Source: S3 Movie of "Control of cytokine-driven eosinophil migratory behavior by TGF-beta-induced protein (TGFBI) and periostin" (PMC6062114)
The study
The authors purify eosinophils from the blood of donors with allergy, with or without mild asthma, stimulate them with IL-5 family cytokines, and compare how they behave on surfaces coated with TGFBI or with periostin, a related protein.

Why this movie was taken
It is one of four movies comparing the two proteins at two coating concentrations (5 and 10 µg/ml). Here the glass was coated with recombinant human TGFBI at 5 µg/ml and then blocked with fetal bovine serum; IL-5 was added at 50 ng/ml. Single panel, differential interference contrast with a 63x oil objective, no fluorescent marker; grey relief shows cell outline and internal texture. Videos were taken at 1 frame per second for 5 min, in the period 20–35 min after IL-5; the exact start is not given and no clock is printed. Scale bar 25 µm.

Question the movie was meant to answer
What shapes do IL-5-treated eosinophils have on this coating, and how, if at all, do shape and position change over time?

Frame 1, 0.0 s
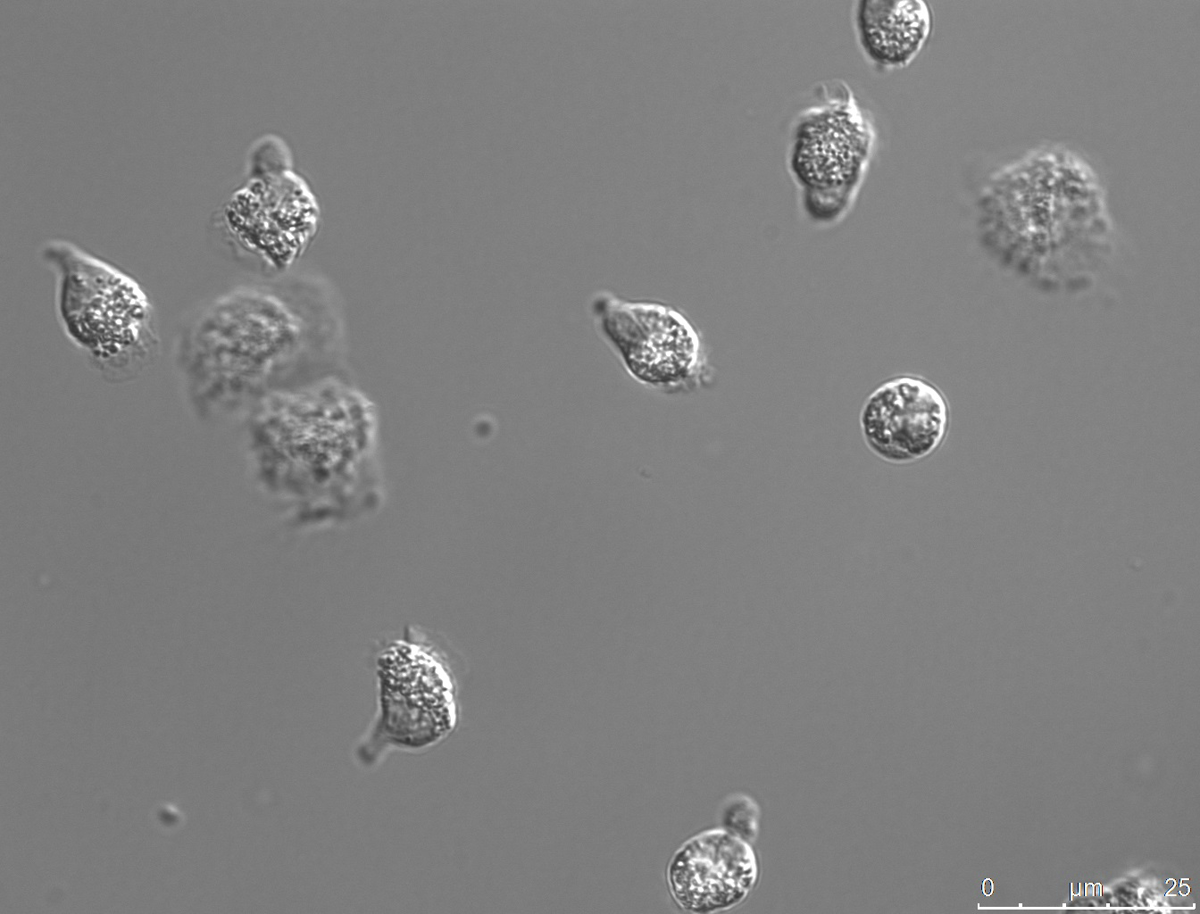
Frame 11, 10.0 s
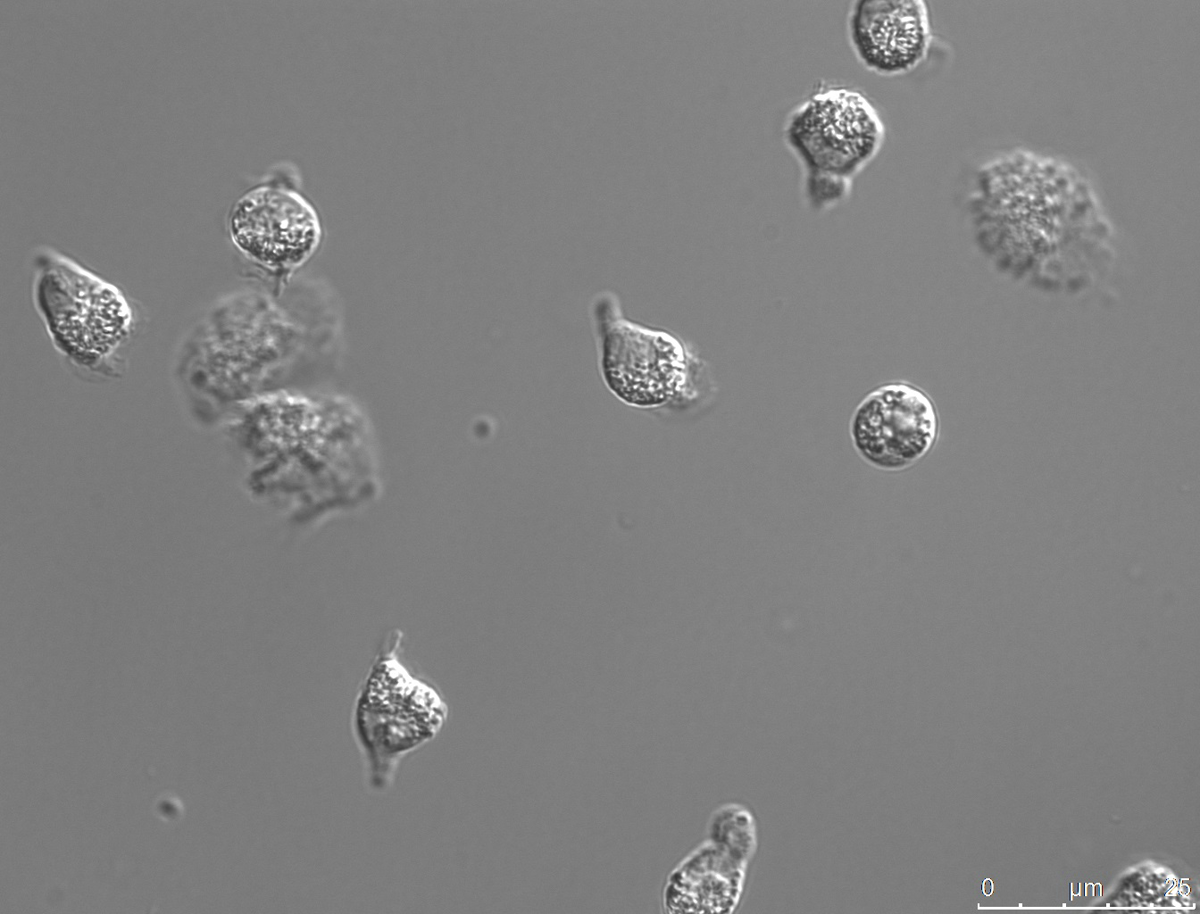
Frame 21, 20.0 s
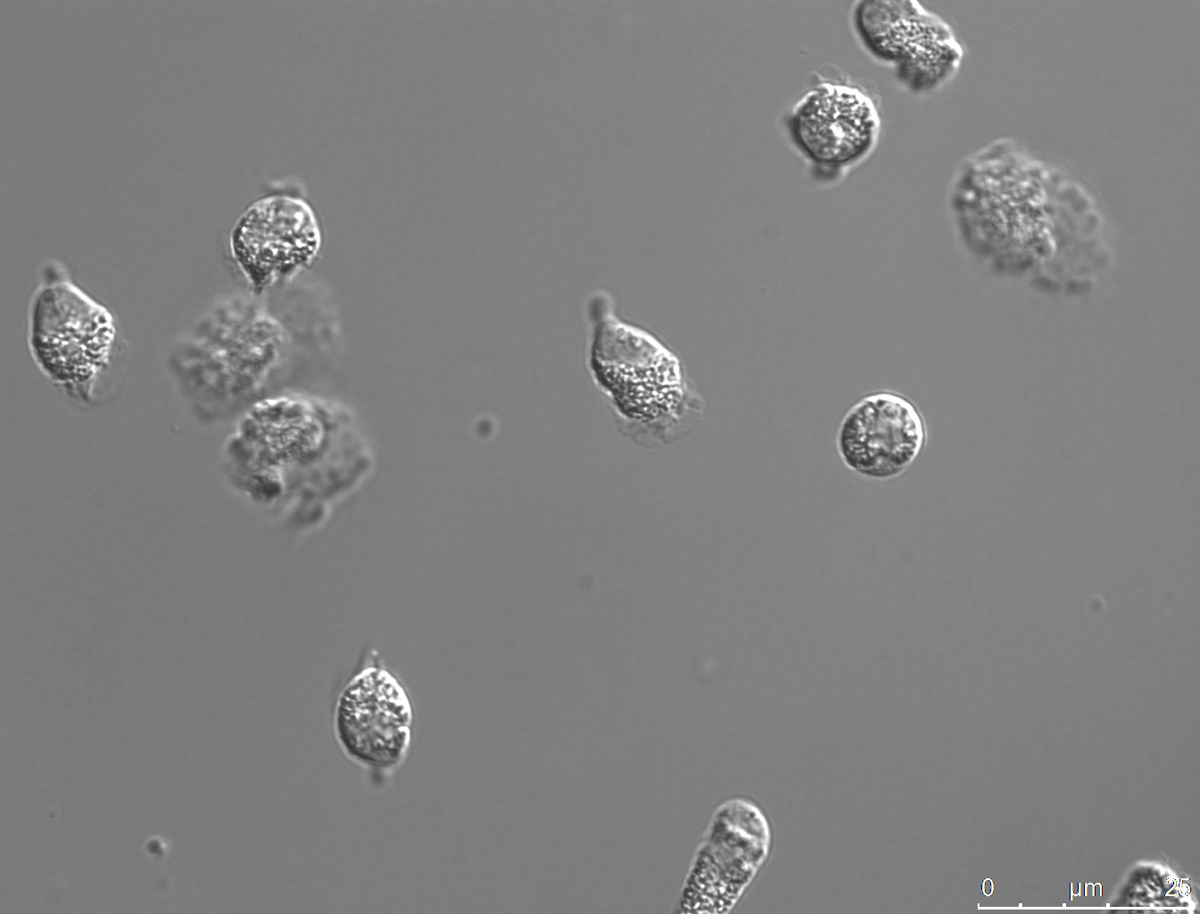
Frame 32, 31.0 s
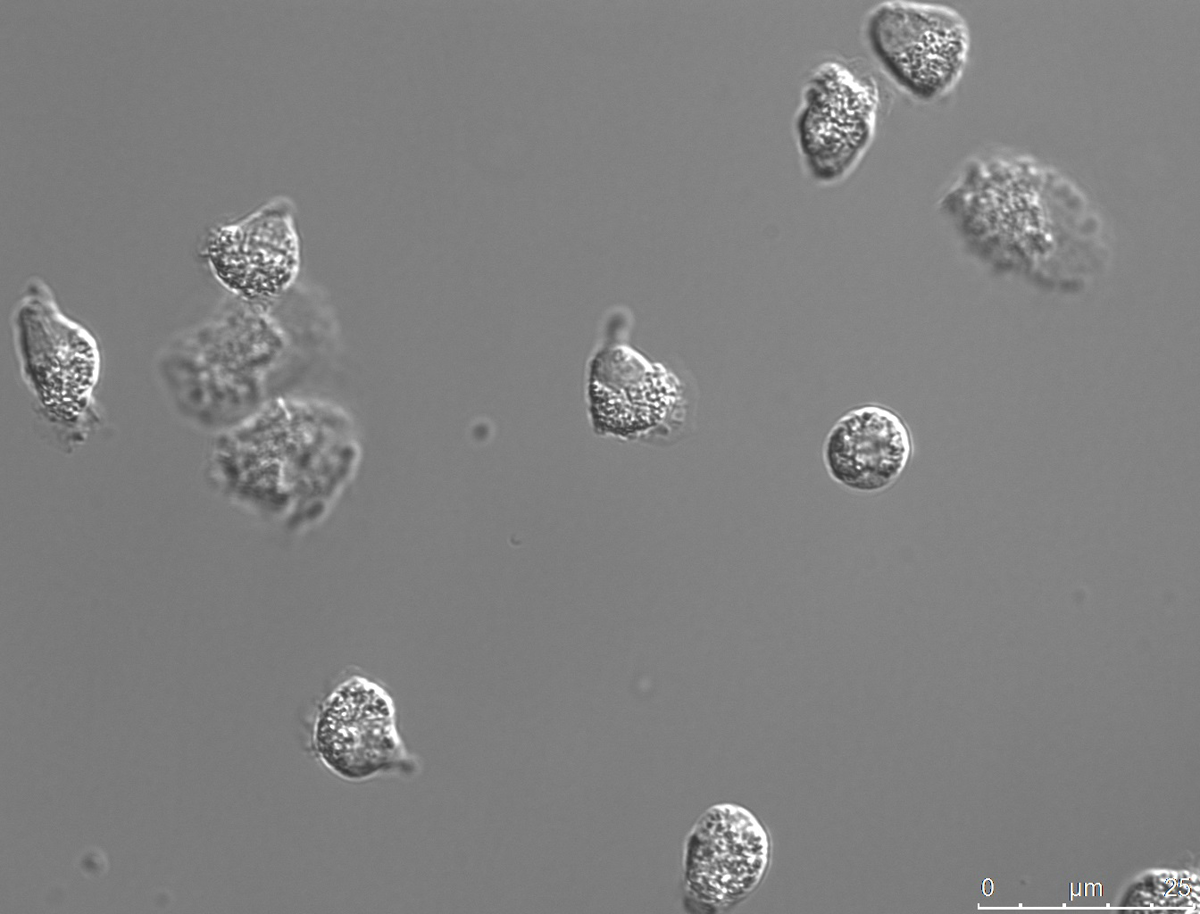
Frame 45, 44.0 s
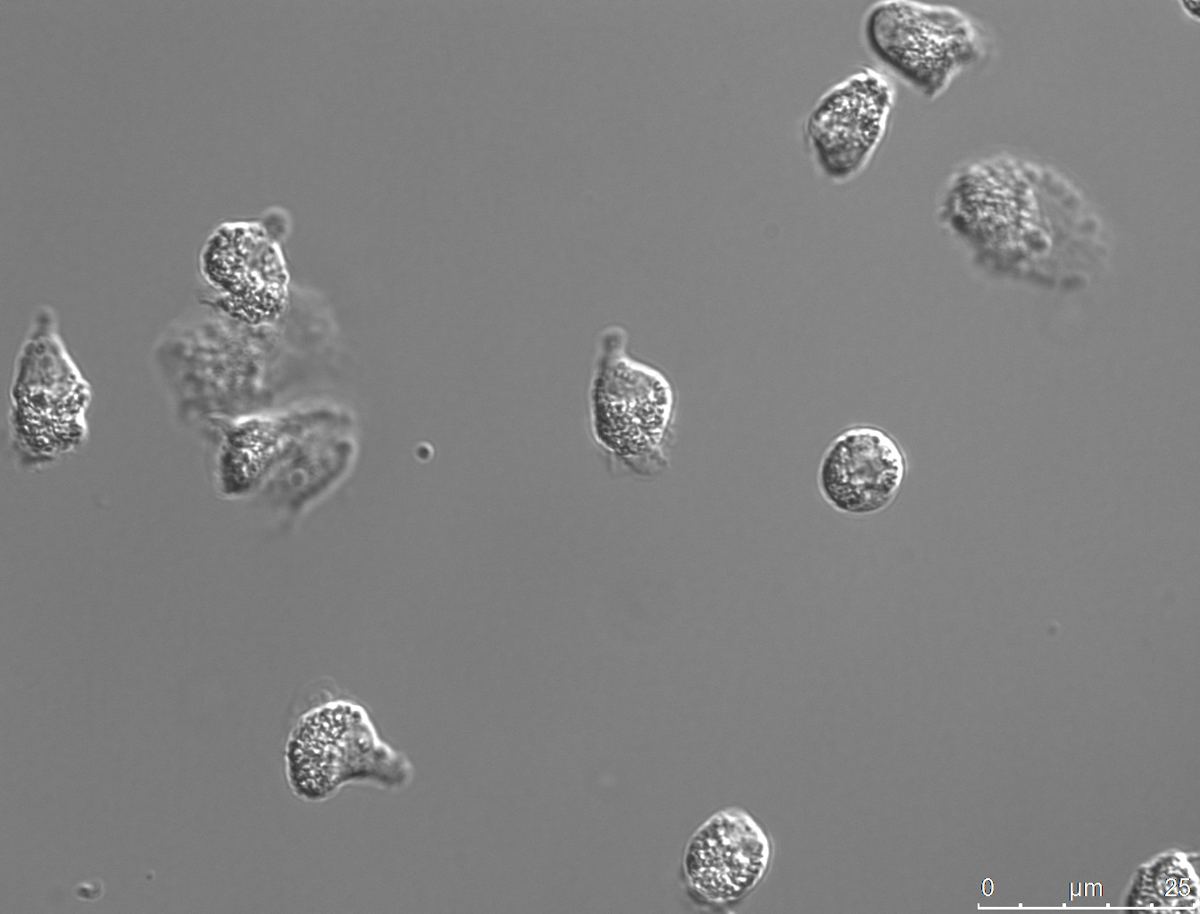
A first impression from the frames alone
The shared drift turns as well as fades, and the central cell's sideways travel follows it, leaving about 18 µm of excess along its own axis. Seen, by rough reading from the sheets (about ±1 µm): the round cell first slides obliquely, with sideways and lengthwise parts about equal to 34 s. Its sideways travel is nearly over by about 200 s while lengthwise sliding continues. The central cell's sideways travel also stops near 180–200 s, and both totals are about 15–16 µm. Lengthwise the central cell gains about 18 µm on the round cell. A particle track, if it is one particle, turns similarly. Inference: the sideways part is probably passive carriage and the lengthwise excess is a candidate for active motion. The notes compare distances but not this change in direction.

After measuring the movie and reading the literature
Equal sideways drift does not prove carriage
A round cell slides along a turning, slowing path and one nearby polarised cell ends equally far sideways, but the two do not move sideways in step and two of six polarised cells crawl across or against the slide, so this movie cannot tell carriage from ordinary crawling.

What cannot be tested comes first. There are no beads, no sealed chamber and no marker of adhesion, so whether a current carries the central eosinophil is undecided here.

The first reader's end-point numbers are right. Over 300 s the round cell moves 14.7 µm left and 36.0 down, the central cell 14.6 and 54.9, an excess of 18.9 µm. The round cell's path turns from 62° left of down to within about 15° by 120-180 s, then slows. Suspended particles turn in broadly the same order, with exceptions, and spread cells show no sustained shift. A weak current is the likeliest cause, but inferred: the round cell does not visibly roll, in a weak test, and a second, edge-cut round cell shares its heading within 9° but not its step-by-step speed.

The claimed joint decline of sideways speed is not there. The round cell falls from 9.3 to 3.1 µm/min by 60-90 s; the central cell rises from 3.6 to 7.4 and is still 6.4 at 120-150 s, when the round cell is at 0.7. The sideways gap swings from +3.4 to -3.3 µm before closing. That swing is weak evidence, since two round cells differ by 3.4 µm over 76 s. In 10 s windows the pair does correlate, sideways r 0.57, and 0.39 (p 0.03) after detrending, against my reading; in detrended 20 and 30 s windows it does not.

Across the field, 4 of 6 polarised cells head within 16° of the round cell and 2 of 6 go across or against it; sideways totals match within 1.5 µm in 3 of 6, one of which later diverges. So a common bias exists, but not a drift shared by all. It could be partial carriage, a shared cue or chance with six cells.

The central cell keeps a ruffling front and trailing knob, travels nearly all its path along its own axis, and its 0.19 µm/s resembles the 0.2 the paper gives on periostin. Ordinary crawling could explain all its motion; at least 5 µm of its leftward travel at 60-180 s is unmatched by the round cell.

In S2 and S4, 2 of 3 other movies, a round cell also changes place on a curved path. The paper, in the text read and in Figs 2 and 3, neither reports nor plots drift. Nearest opened work is the source itself; flow-guided T cells differ in imposed flow and cell type. What remains is a caution: equal totals from one tracer do not establish shared transport.

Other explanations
1. Partial carriage of a loosely held crawling cell, about 28%. For: 4 of 6 headings shared, 10 s correlation. Against: 1 of 5 cells shows such correlation; sideways gap changes by 6.7 µm. The gap itself (3.4 µm) is no larger than that between the two round cells (3.4 µm over 76 s, one edge-cut), so it is weak evidence.
2. Full sideways carriage plus about 19 µm active excess (first reader), about 15%. For: end totals agree to 0.1 µm; C minus R resolves to 21.1 µm along the axis, 1.4 across. Against: sideways time courses differ; totals match in only 3 of 6 cells. The laboratory-frame track is also axial, so axis alignment does not decide.
3. Round cell itself motile, or all share a cue such as unmixed IL-5, about 6%. For: no visible rolling. Against: round, unpolarised; particles turn too.
4. Stage or focus shift, about 1%. Against: anchor shifts mostly below 0.6 µm per 15-25 s, with x shifts of 0.76 and 4.2 µm and y shifts of 1.2 and 1.4 µm in single intervals, not repeated (the 4.2 is probably mis-registration); no repeated frames.

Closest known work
Nearest opened: PMC6062114 (source): same movie, same acorn-shaped crawling at about the same speed; drift untreated. What is left beyond it is only the tracked drift and the caution about one-tracer subtraction. PMC6527389 (opened at passages): T cells crawl up- or downstream by ligand; flow imposed at 100 per second, other cell type. PMC3212573 (opened at passages): Dictyostelium walking, gliding, swimming; no tracer subtraction in passages read. PMC7910834 (title and opening only): IL-5-induced eosinophil polarisation and migration. Searches for stray-flow correction found nothing close, which is weak evidence of absence.

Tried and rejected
First segmentation gave no output, redone. First anchor test failed on a library argument, redone. Rolling control recovered only 0.40 of 0.58 µm and 0.25 of 1.30 µm, and rolling moves equatorial texture out of plane, so this test is weak. Axis-versus-heading correlation was uninformative (0.13 at lag 0). Second round cell could not be followed after contact. High-gain view saturated. Late particles partly linked to fixed dirt, not used. S4 round-cell area merged with a neighbour, rate not used. My first draft called the sideways match coincidental; the six-cell count did not support that wording and it is withdrawn.

